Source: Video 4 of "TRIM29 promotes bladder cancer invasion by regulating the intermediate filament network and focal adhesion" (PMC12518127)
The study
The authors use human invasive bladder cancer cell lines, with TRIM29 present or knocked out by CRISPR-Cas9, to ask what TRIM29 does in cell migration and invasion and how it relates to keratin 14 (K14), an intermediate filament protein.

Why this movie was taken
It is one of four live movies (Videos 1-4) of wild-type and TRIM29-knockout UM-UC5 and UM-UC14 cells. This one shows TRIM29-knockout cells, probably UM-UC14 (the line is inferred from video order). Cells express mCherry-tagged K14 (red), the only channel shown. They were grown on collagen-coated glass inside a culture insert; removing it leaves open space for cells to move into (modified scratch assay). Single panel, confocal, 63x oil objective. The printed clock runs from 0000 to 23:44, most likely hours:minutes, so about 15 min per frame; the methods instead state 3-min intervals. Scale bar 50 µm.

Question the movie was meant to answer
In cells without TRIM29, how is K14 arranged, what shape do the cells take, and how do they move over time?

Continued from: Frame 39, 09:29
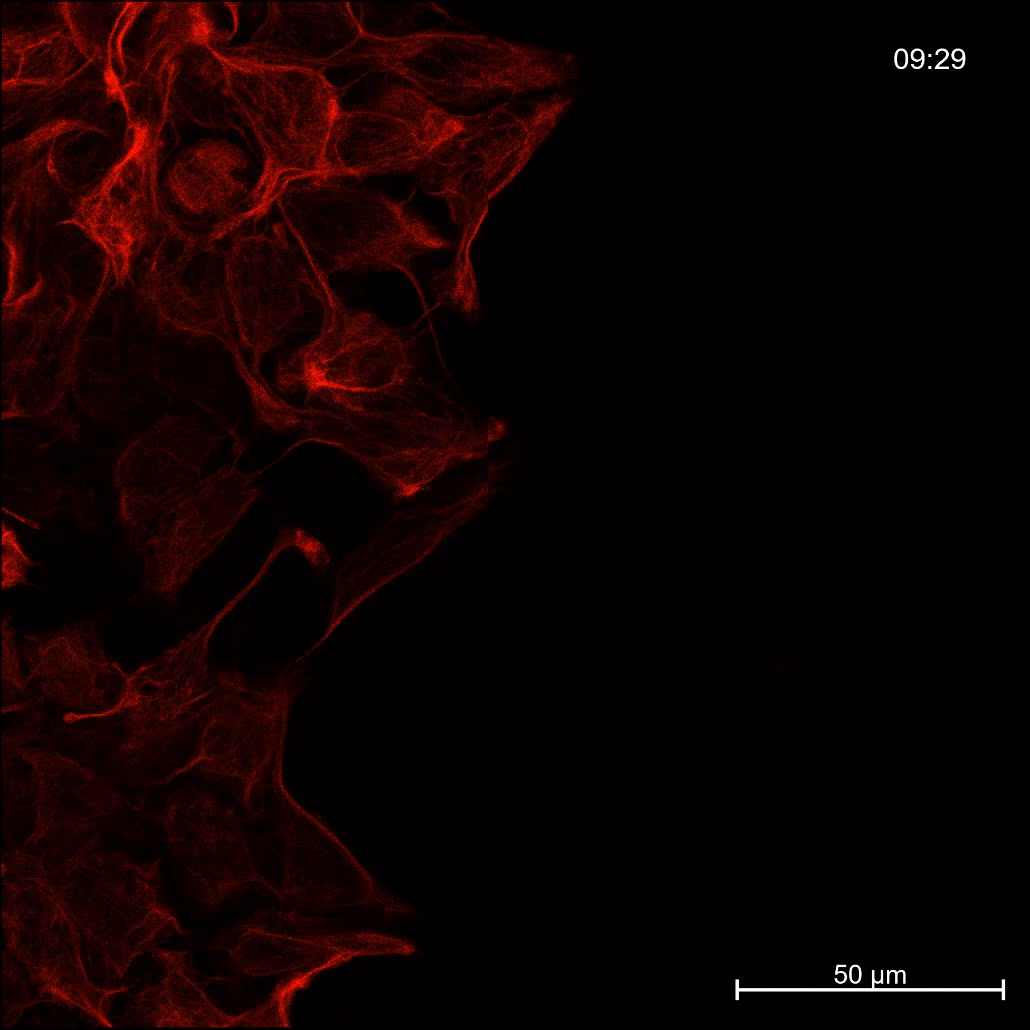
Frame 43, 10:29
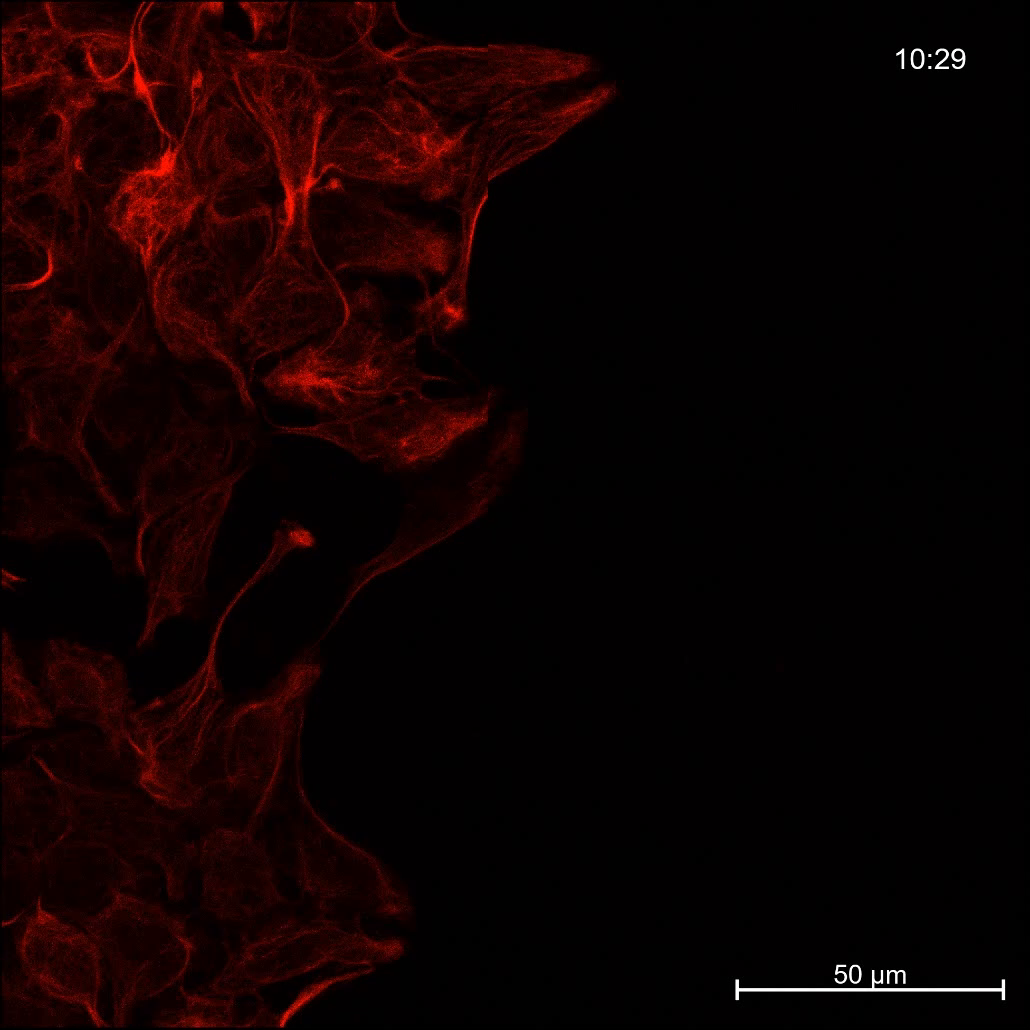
The knockout cells keep remodelling while the front becomes patchy, and the rounded inland cell probably divides. Between 09:29 and 09:44 its single K14 disc gives way to two K14 bodies, stacked roughly parallel to the front. By 10:14 the upper is an oval mesh and the lower a shallow crescent, as expected of respreading daughters. Their abruptness and pairing favour mitosis over extrusion or engulfment, though without a DNA marker this is unproven. In other epithelia, keratin networks partly disassemble in mitosis and then rebuild, consistent with the diffuse K14 seen earlier.

The second upper corner gains about 9 µm, with K14 fibres aligned toward its tip, but the foot slips back slightly and the lowest front stalls. Beside the division, a K14 cable loses its outward arm, leaving a small curl, and the remainder gathers into a dense upright bundle, probably reloading tension.

In the break, the crossing cell reabsorbs its inland tail, while a dim upper cell extends about 10 µm toward the lower group.

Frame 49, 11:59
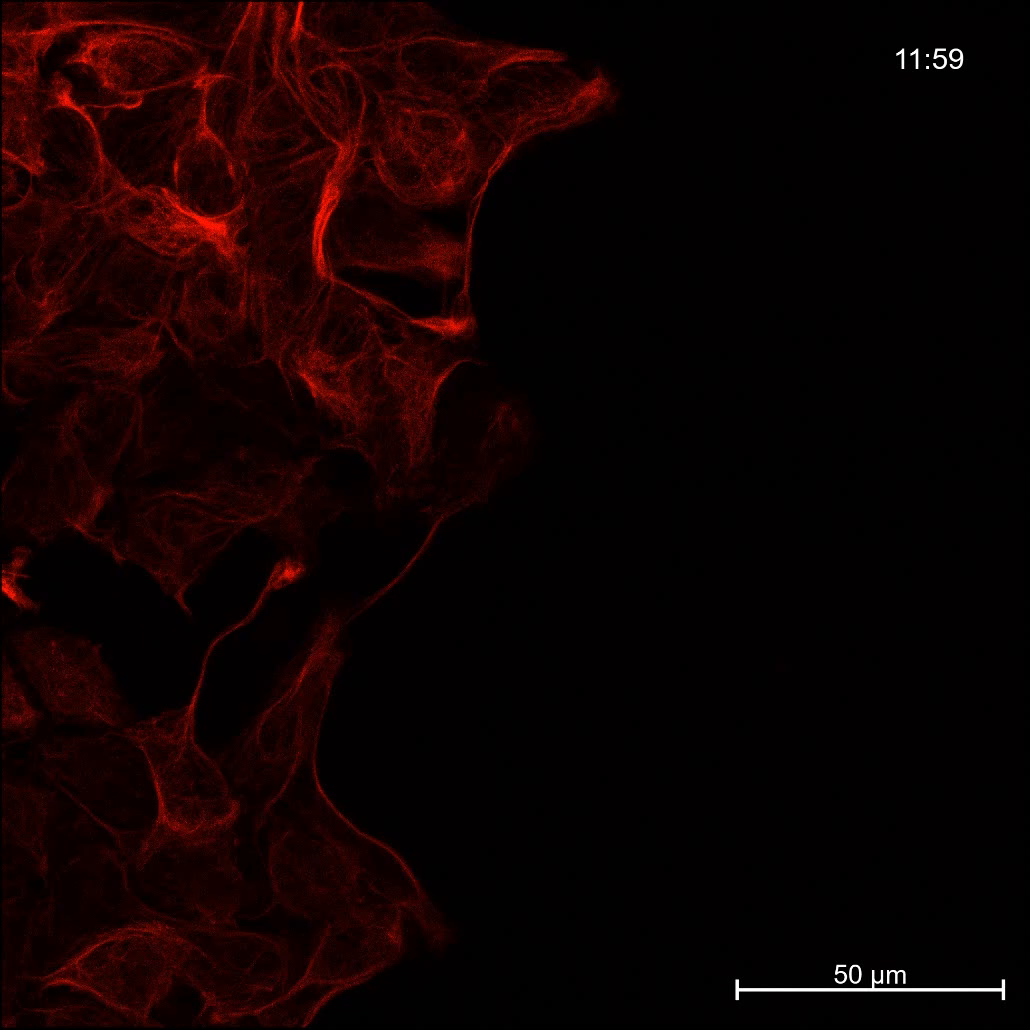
The knockout cells' upper front now stalls while the cells behind redistribute their contacts. The second upper corner holds its position and the first slips back about 4 µm; only the lower group's main corner gains, roughly 8 µm, behind a taut K14 strap along its margin.

Inland, one cell loses its long curved K14 tail between 10:29 and 10:44, its lower edge recoiling nearly 20 µm into a compact oval. Fine K14 later appears in the vacated space, so a neighbour probably spreads there. The upright bundle drops its inland limb by about 11:14, then links to the knot below the upper arc, enclosing a widening K14-free space; this suggests load shifting to another contact.

The dim upper cell gives up its narrow tip and broadens toward the front, filling much of the upper break. The bridge's process draws out into a thread but holds, and the lower group extends about 10 µm along it. The crossing cell's bulb-tipped process slips back about 7 µm, having apparently found no lasting partner.

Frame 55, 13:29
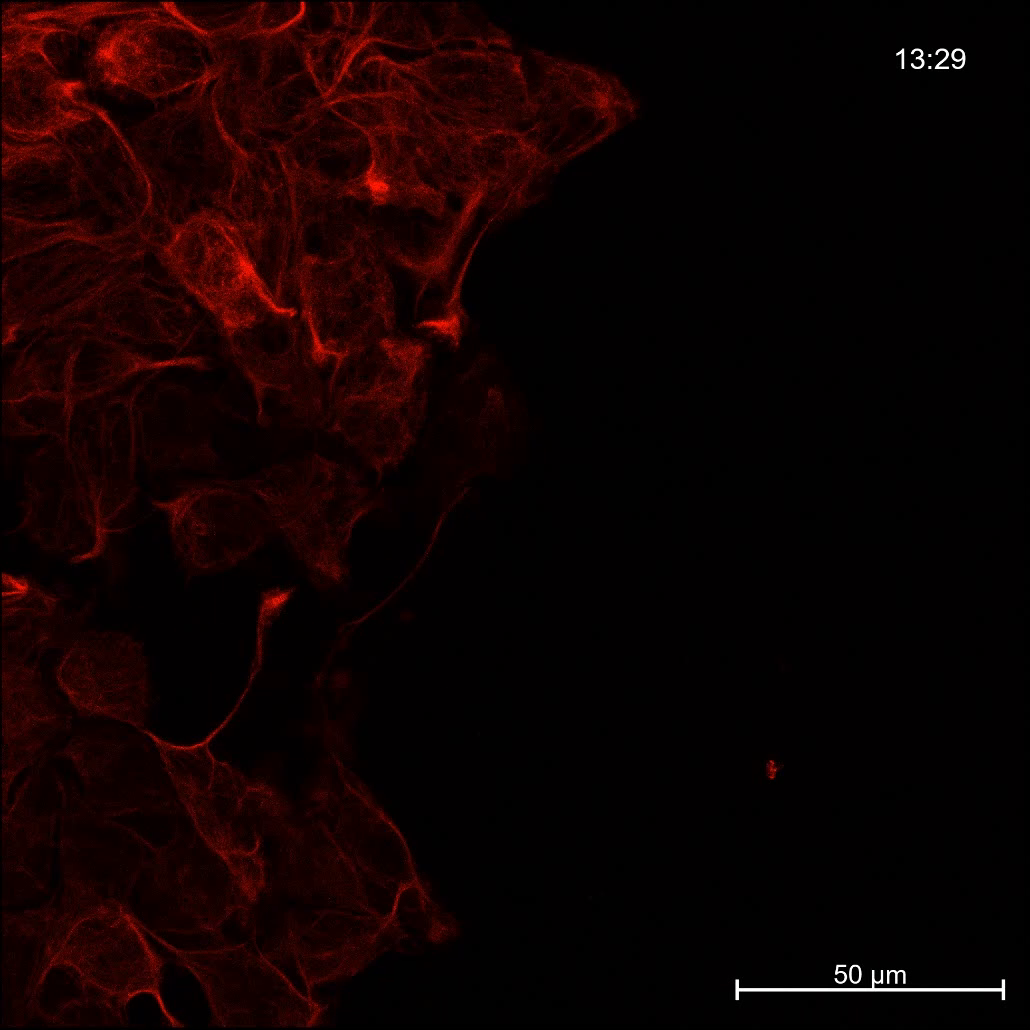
The knockout cells let go of two loaded links while the front stalls: the upper tip gains only 3-4 µm, its K14 fan broadening behind it, and the lower group's main corner holds still.

The upright K14 bundle stays taut to 12:14, kinks by 12:29, zigzags by 12:44, then packs into a small knot, its lower end drawn up about 15 µm. Buckling before compaction means tension was lost first, so its lower anchor probably failed; cells then close in on the K14-free space beside it.

The lower group's process toward the bridge loses its filaments between 11:59 and 12:14, when its K14 mesh and nuclear outline give way to a diffuse haze that breaks into faint granules by 12:44. Cell damage or death, or lifting out of focus, could explain this; simple retraction would not readily turn filaments diffuse. The thread survives but dims.

The crossing cell's body shifts away, pulling its process base into a cable toward an inland neighbour, while the bulb slips back about 6 µm. The dim upper cell pushes a new pointed corner outward into the break. Inland, the K14-dense cell compacts into an oval mesh with a trailing or leading cable.

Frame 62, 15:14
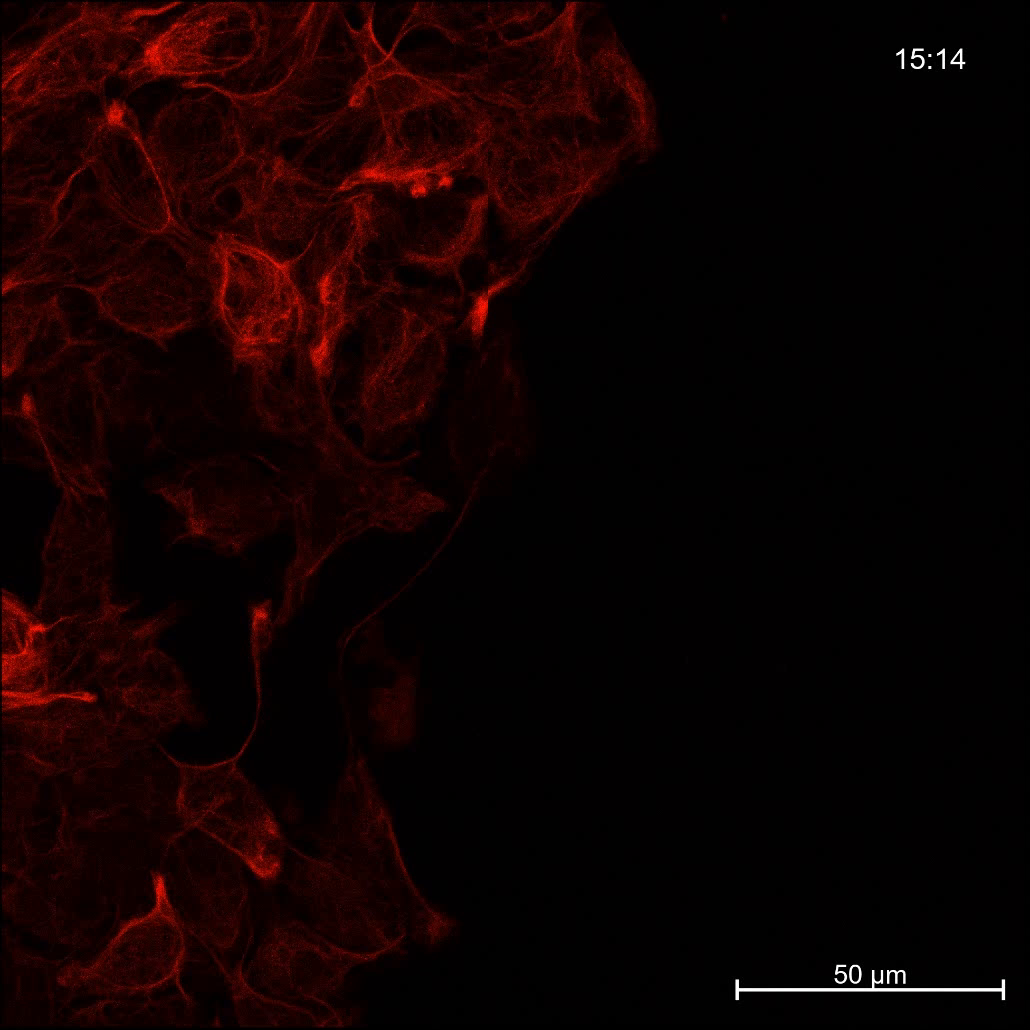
The knockout cells broaden their upper front and begin closing the break behind it. The pointed tip gains only about 4 µm, but its upper flank fills in by roughly 20 µm, leaving a blunt edge with a K14 arc along it. The marginal strap below straightens, so the edge is probably under tension.

The dim upper cell advances its outward corner about 12 µm, and from 14:44 sends a second process down until, by 15:14, it appears to touch the crossing cell's bulb. Farther inland, a K14-poor cell column joins the two groups by 14:44. The outer thread also holds. A small K14 haze lingers beside it where the lower process lost its filaments, and a larger diffuse patch appears by 14:59; this could be damaged remains, a lifted cell or a cell entering focus.

The K14-dense inland cell reabsorbs its cable by 13:59, then shifts about 10 µm toward where the cable pointed, so the cable was on its leading side. Its K14 becomes a cage around a probable nucleus. The knot left by the upright bundle stretches into a beaded bar, perhaps reloaded by its neighbours, while the lower corner stalls.

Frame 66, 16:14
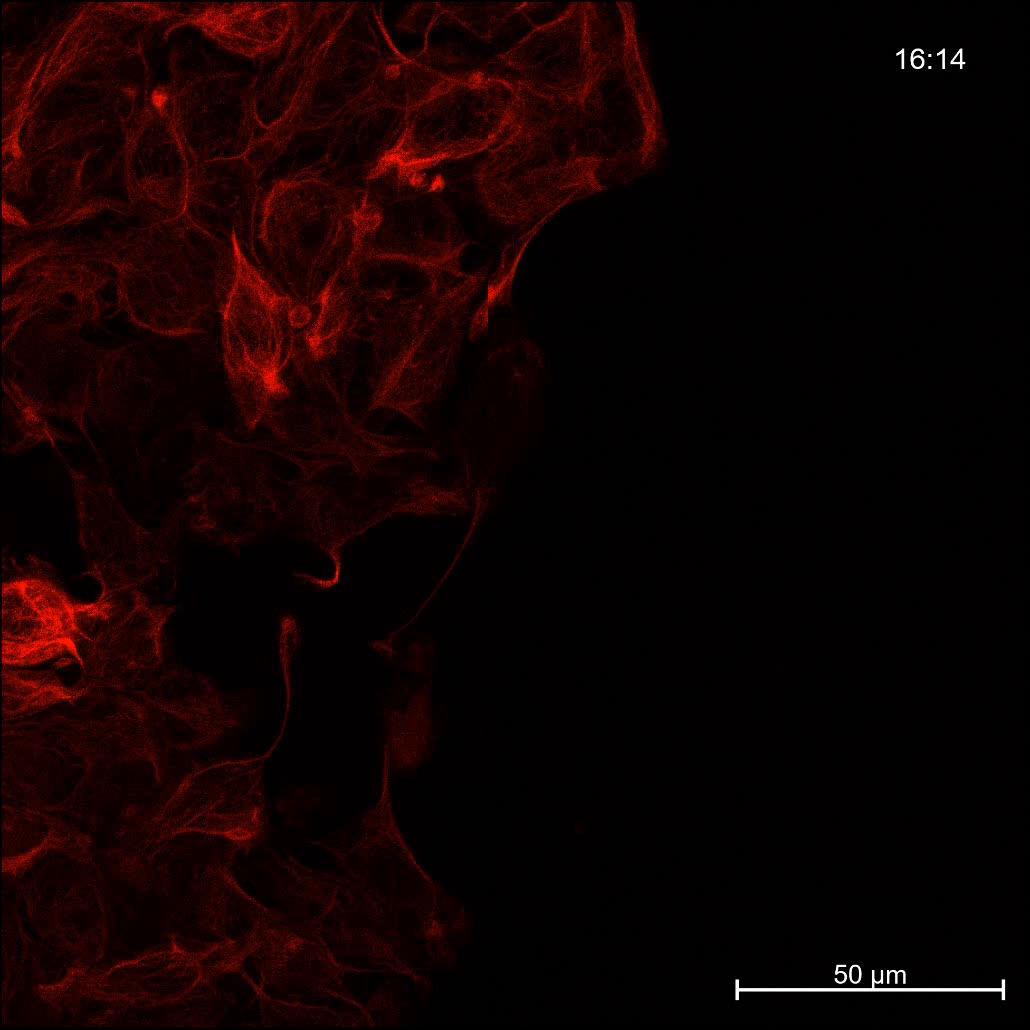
The knockout cells fail to secure their newest link across the break, yet close it from inland. The dim upper cell's second process lies beside the crossing cell's bulb until 15:29, then shortens about 10 µm. From 15:44 it grows an inward side branch, and by 16:14 a K14 hook remains, so that contact was brief at best. The bulb survives, shifting outward as its cell body moves toward the break.

The outer thread now ends in a small flared foot beside the diffuse patch, with a separate K14 spike rising from the lower group. The K14 link has probably parted, though K14-poor membrane could persist. Meanwhile, the K14-poor column shifts outward and joins the neighbouring upper cell, narrowing the break.

Inland, the caged cell stretches into a spindle about 13 µm farther toward the break, K14 concentrating near its leading end, probably along tension. A 4 µm K14 ring beside it could be a bleb or engulfed fragment. The front gains only 2-3 µm, its upper edge bowing inward along the strap, as expected between anchored points.

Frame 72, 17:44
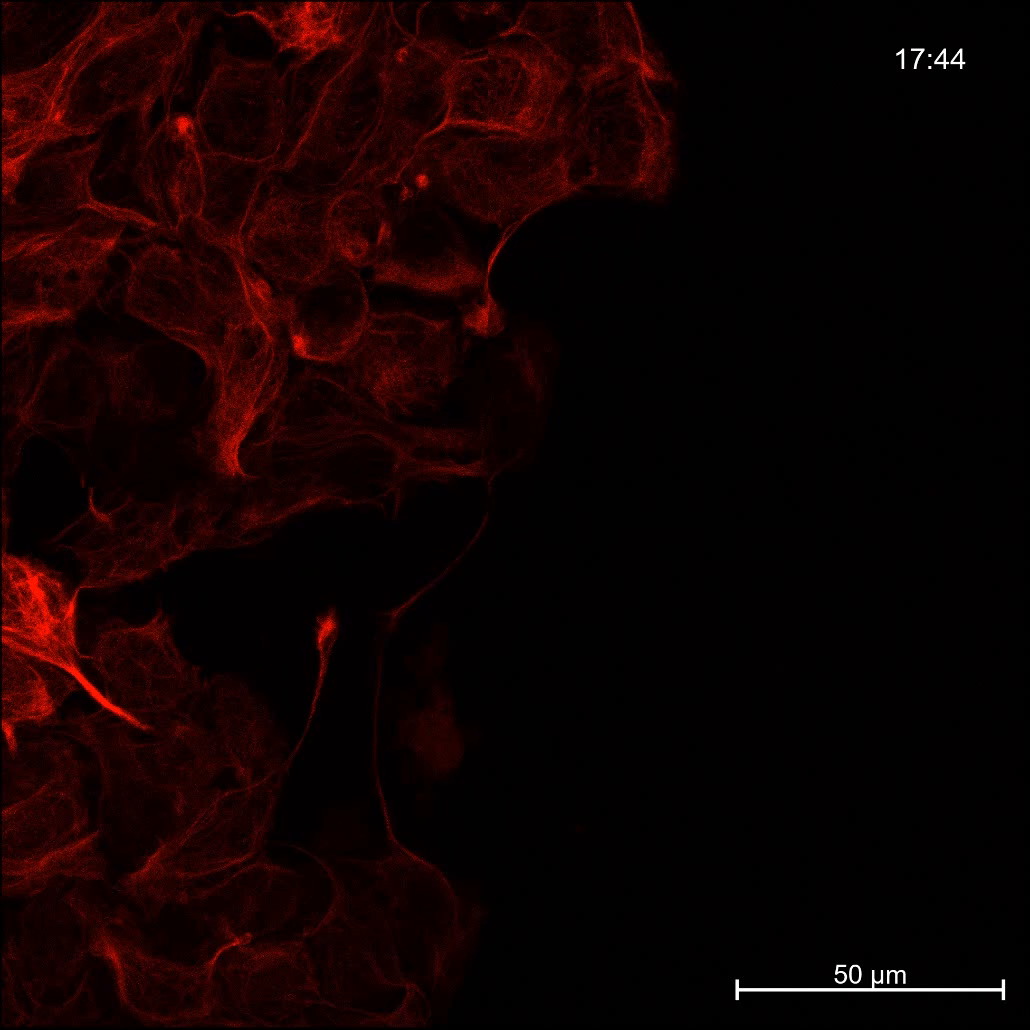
The knockout cells rearrange behind a nearly stalled front, and one inland cell rounds up and probably divides. Between 16:44 and 16:59, K14 cables beside the spindle cell give way to dense caps at opposite sides of a round cell. This becomes mottled by 17:14, and two rounded K14 outlines occupy the area by 17:29. Their timing favours mitosis, though without a DNA marker a neighbour or engulfment remains possible. The beaded bar meanwhile thins to small spots, having apparently lost its load.

The spindle cell, formerly the K14-dense cell, drives its leading end about 8 µm toward the break, K14 gathering in a foot and stretching into a cable behind. A second, brighter K14-dense cell now stands at the inland end of the break. It extends a process by 16:44, withdraws it, and by 17:14 holds a thicker one in another direction, perhaps redirecting its polarity.

The K14-poor column loses its hold on the lower group, reopening the break inland, while the hook is absorbed into a smoother upper edge. The outer thread is continuous again with a kink, so it had either dimmed or rejoined rather than been lost, as I suggested.

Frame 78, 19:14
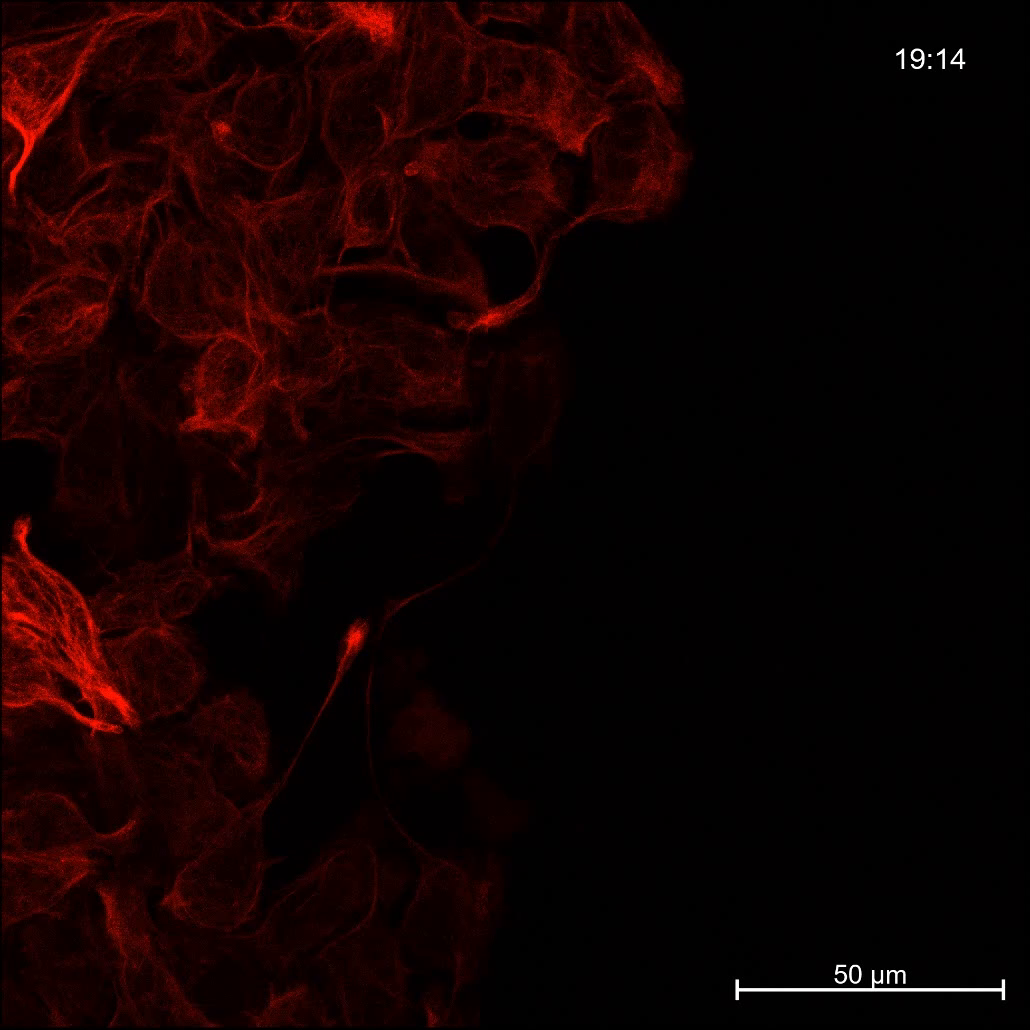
The knockout cells behind the front press outward while the edge barely moves: several upper inland cells shift roughly 5-10 µm toward the gap, but the upper tip gains only about 3 µm and the lower corner 4-5 µm.

The spindle cell abandons its advance. Its K14 foot swings about 9 µm inland by 18:14, then draws back between 18:44 and 19:14, leaving a blunt base and a K14 cage around a probable nucleus. It has probably lost its leading adhesion and polarity.

The K14-dense cell converts its thick process into a fan of parallel cables. By 18:44 it has a second tip at the opposite end, as though pulled between two anchors. Beside it, the K14 mesh along the break narrows from 18:14 and separates into two parts joined by a strand, probably neighbours parting.

The upper marginal strap bows outward and thickens. The crossing cell's bulb moves about 6 µm outward on a straightened stalk, nearing the thread. The lower rounded outline flattens by 18:44, consistent with a respreading daughter.

